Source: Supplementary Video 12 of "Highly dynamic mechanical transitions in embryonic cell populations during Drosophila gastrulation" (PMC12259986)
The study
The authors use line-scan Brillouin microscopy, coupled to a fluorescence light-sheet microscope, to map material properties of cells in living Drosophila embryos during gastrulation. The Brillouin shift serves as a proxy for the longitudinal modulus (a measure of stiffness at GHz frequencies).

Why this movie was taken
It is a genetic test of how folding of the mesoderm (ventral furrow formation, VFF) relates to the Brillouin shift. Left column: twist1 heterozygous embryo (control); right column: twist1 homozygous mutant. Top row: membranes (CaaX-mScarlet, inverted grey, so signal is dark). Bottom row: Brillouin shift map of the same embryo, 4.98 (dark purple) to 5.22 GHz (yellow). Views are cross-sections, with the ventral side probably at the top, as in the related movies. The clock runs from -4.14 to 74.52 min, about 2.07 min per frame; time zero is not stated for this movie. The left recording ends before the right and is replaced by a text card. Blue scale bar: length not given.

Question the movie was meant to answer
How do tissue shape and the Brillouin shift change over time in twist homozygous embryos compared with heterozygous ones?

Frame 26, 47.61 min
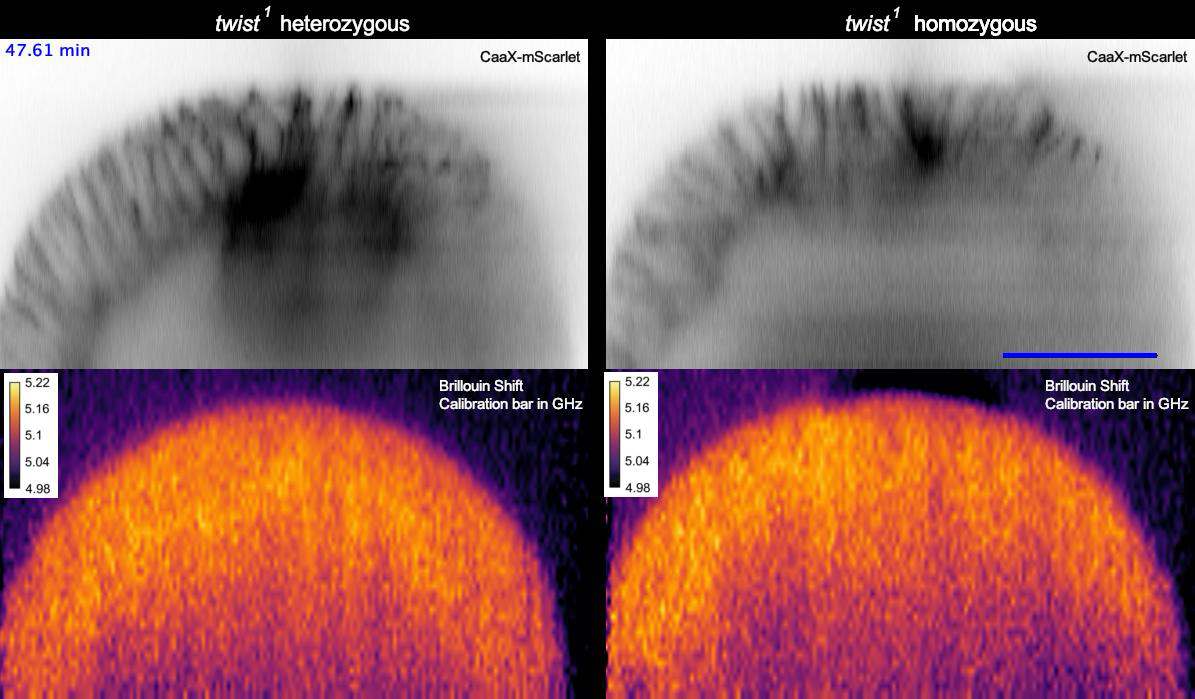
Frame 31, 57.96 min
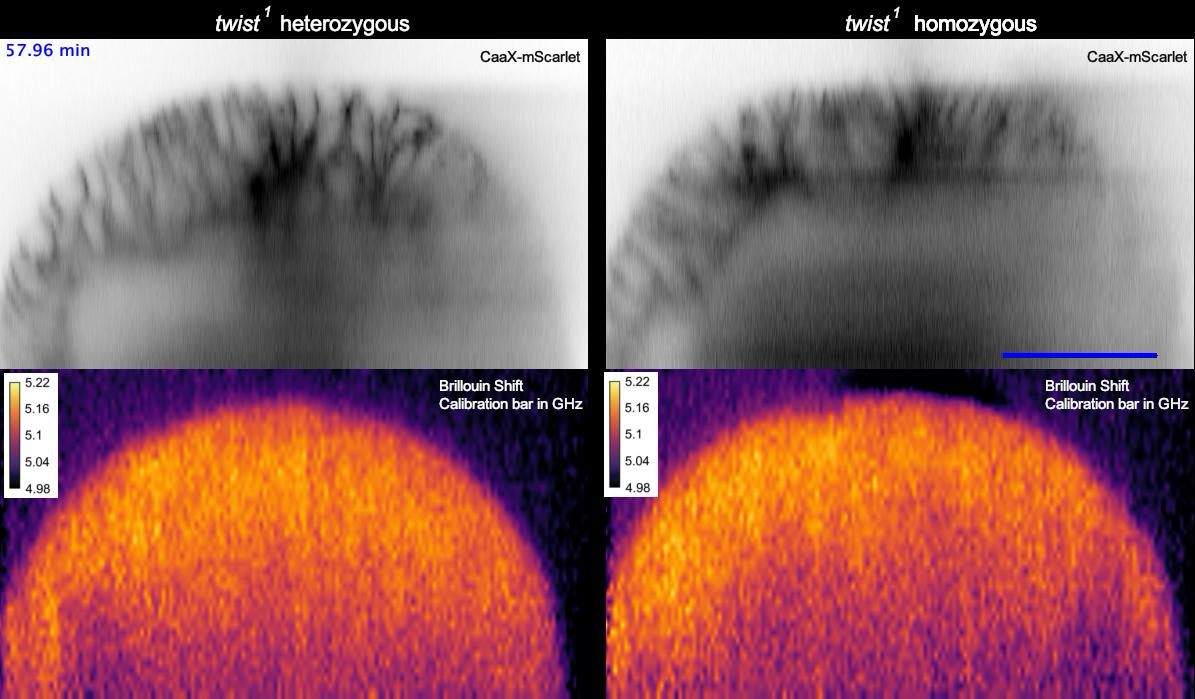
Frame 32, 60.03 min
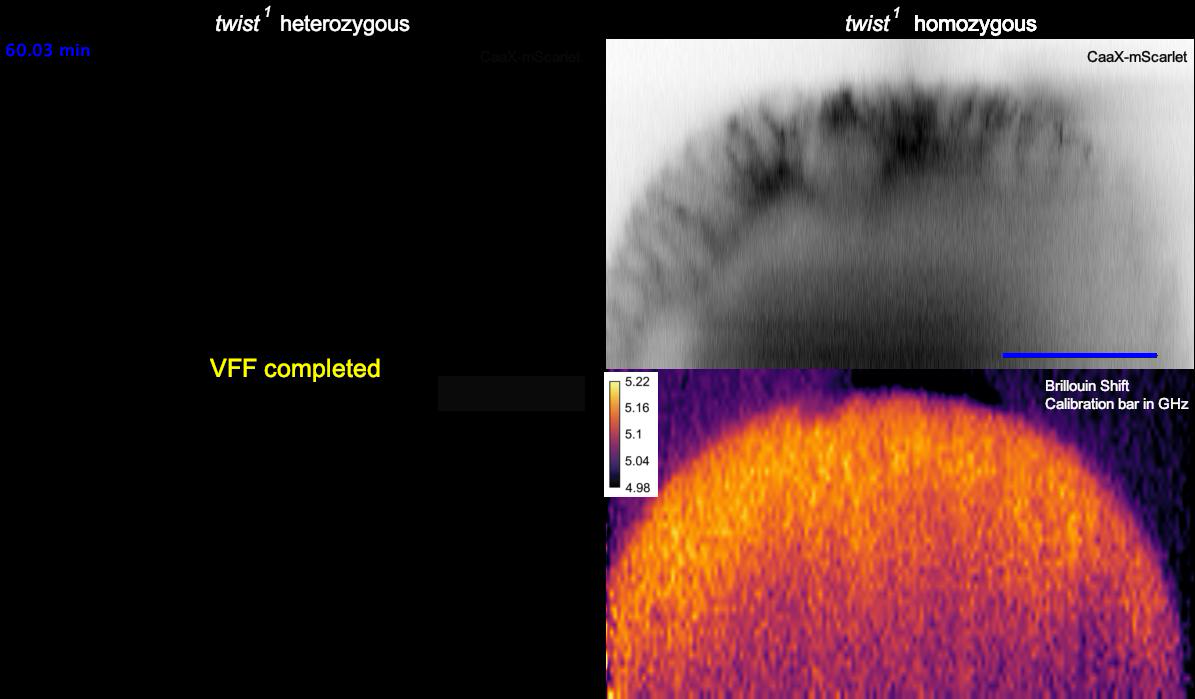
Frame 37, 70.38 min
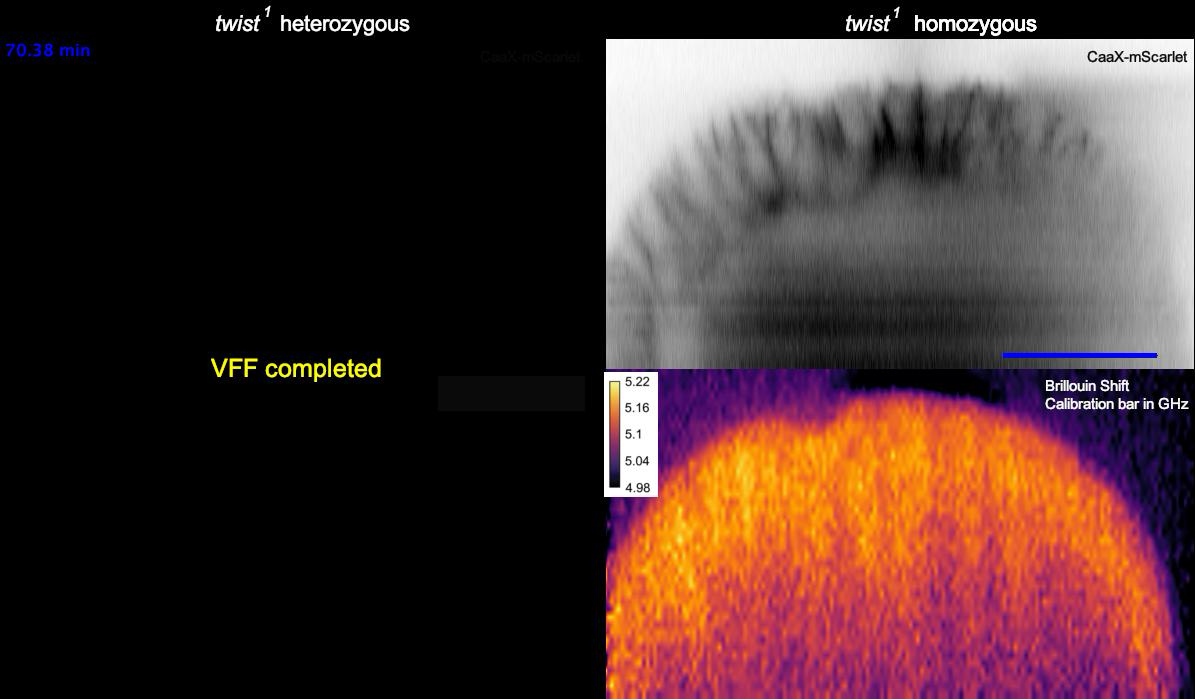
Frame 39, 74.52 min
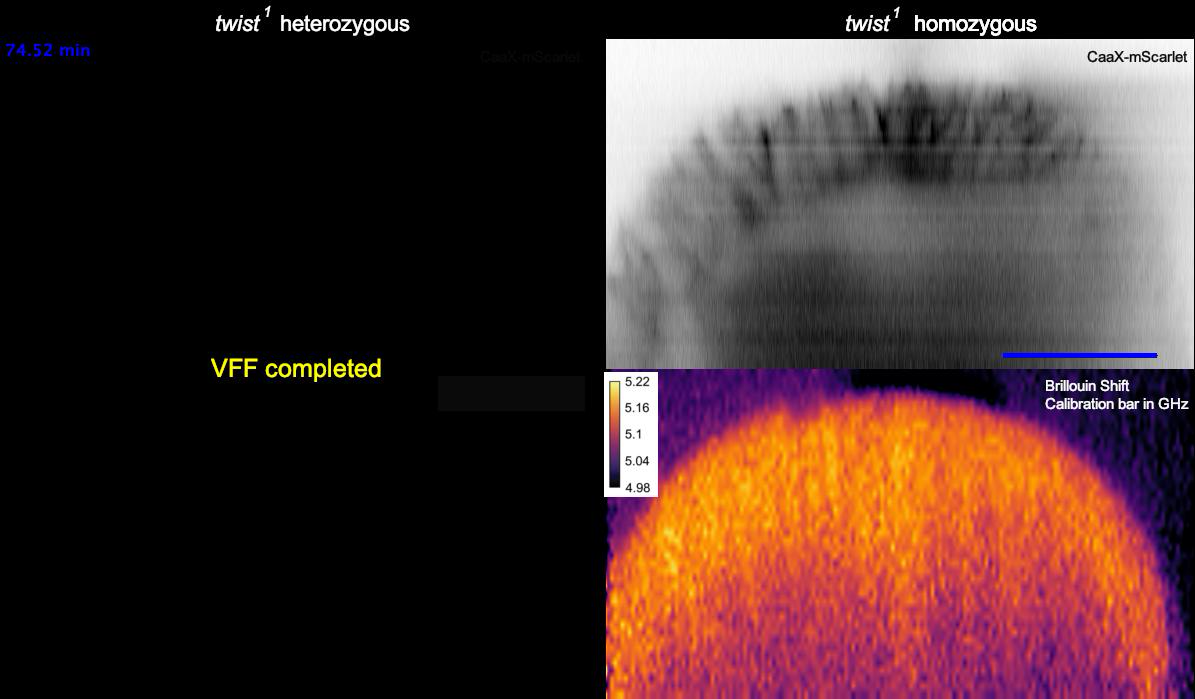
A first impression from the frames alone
Late rise in Brillouin shift in a Twist-less ventral sheet that never folds. Seen: after about 58-60 min, high shift spreads from the flank across the midline and is broken into streaks along the cells' height; the notes put the central gain at almost 0.02 GHz, with yolk and the opposite flank level. The membranes show no furrow, and the dent is relaxing meanwhile. This rise is larger than the folding rise in the heterozygote, and the background does not predict it. Inference: ventral cells have a second, Twist-independent way to raise shift, such as mitotic entry, redistribution of lipid droplets or yolk granules, microtubule reorganisation, or different cells entering the plane. The streaks run along the optical depth direction, so a line-scan effect must be excluded.

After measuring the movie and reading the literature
Late Brillouin rise runs through cells into yolk
In one twist-mutant fly embryo a stiffness-related signal creeps up after an hour, but it rises most beneath the cells and continues into the yolk, on top of stripes fixed in the microscope image, so it does not show that the cells stiffen and its cause remains untested.

The decisive tests are missing. Only one twist homozygote is published as a movie, nothing else I opened lasts beyond 47 min, and no uniform standard or spectra are available. One of my own arguments also failed: subtracting the yolk change in the same columns, which seemed to cancel the mutant rise, would also cancel the real folding rise in the heterozygote (9 MHz in cells, 30 MHz below). I no longer use it as proof.

What is seen. Normal ventral cells fold and their Brillouin shift rises, then falls. In this mutant a band 25 um wide climbs again from about frame 30 to 39: 7 MHz in the cell layer and 15-20 MHz beneath it, in 5 of 5 bins, above frame noise of 1-2 MHz. It does not return to its starting value at depth.

The description around it needs changing. The paper reports a small fold at 53.8 min, left of the image centre. The dent in the Brillouin map deepens to frame 34 and stays to frame 38; it is not relaxing for most of the rise. The band is 11-43 um from it, and the signal at the dent falls. Yolk under the band gains about 10 MHz, and the far flank rises too. In the cell layer the gain is about half that of the heterozygote fold core.

The streaks are a separate matter, and better settled. They are present from the first frames, in cells and yolk alike. They persist in 6 of 6 recordings, narrowly in wild type, and in the one movie shown tilted they tilt with the picture; differences between alternate frames do not show them. They follow the microscope axis. But a fixed pattern cancels in a change over time, so it cannot alone produce the rise.

For the rise I favour, at about 45%, a changing column-linked optical effect: it is largest at or below the cell bases and runs over 60 um deep. Against this, the cell-layer change follows the yolk change only weakly across columns (r 0.28), and shared change under cells and yolk is common, in 22 of 29 time windows. Tissue or cytoplasm entering these columns is close behind (30%). A Twist-independent change in the ventral cells is possible (12%) but unsupported: the material beneath gains more than the cells, and no marker addresses mechanism.

The paper does not report the late gain in the parts read. Its nearest result is the plateau in Colcemid-treated embryos. What is new is one unreplicated gain of unknown cause.

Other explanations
1. Different tissue or basal/yolk cytoplasm entering these columns, about 30%. For: gain peaks under the cells, a small fold forms then, left cell layer is +4 MHz, and in the heterozygote moving tissue gives exactly such a deep columnar rise. Against: no mesoderm is seen entering the yolk under the band; columns to the right are flat on average at depth. Cells could not be tracked singly.
2. Twist-independent material change in ventral cells, about 12%. For: monotonic, 7 MHz in cells, above frame noise, 5 of 5 bins. Against: larger gain below than in the cells, fold columns fall; no marker tests mitosis, microtubules or droplets.
3. Other or mixed, including slow global drift, about 13%. For: left background climbs about 8 MHz over the movie. Against: only about 2 MHz after frame 30, and right background does not rise.

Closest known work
PMC12259986 (opened, source) is nearest: same embryo, late small fold, reduced rise. It also reports that Colcemid-treated embryos, whose mesoderm fails to invaginate, rise less and then stay near their maximum (Fig. 4g 16.4 vs 25.9 MHz). Same: surface mesoderm keeps shift. Differs: plateau before 40 min, not a gain after 58 min. Left as new: only an unreplicated late gain of 7-20 MHz in one embryo, of untested cause.
PMC10172129 (opened in passages): the instrument; precision measured in water at field centre, each line position fitted separately; no late twist data found there.
PMC11081494 (opened only by a search for twist terms, no match): ectoderm extension and mesoderm pull.
PMC5902333 (not opened, abstract opening only): aberrations degrade Brillouin spectroscopy.

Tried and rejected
Same-column yolk subtraction as proof of artefact: withdrawn, failed on the heterozygote fold. Depth coherence as specific to the late window: withdrawn, 22 of 29 windows under cells, though only 6 of 29 for the cell layer. Colour-table error: embryo pixels match inferno, the printed bar matches less well. Repeated frames: none. Late streaks as new structure: rejected. Streak angle as pixel-shape noise: rejected. Same stripe pattern across het and hom: unreliable, best shift changes from +5 to -9 px with filter. Untilted wild-type test: only narrowly above null, raw just below. Wild type at 38-47 min flat or falling, too early to count. Black patch above the embryo: no clear link.

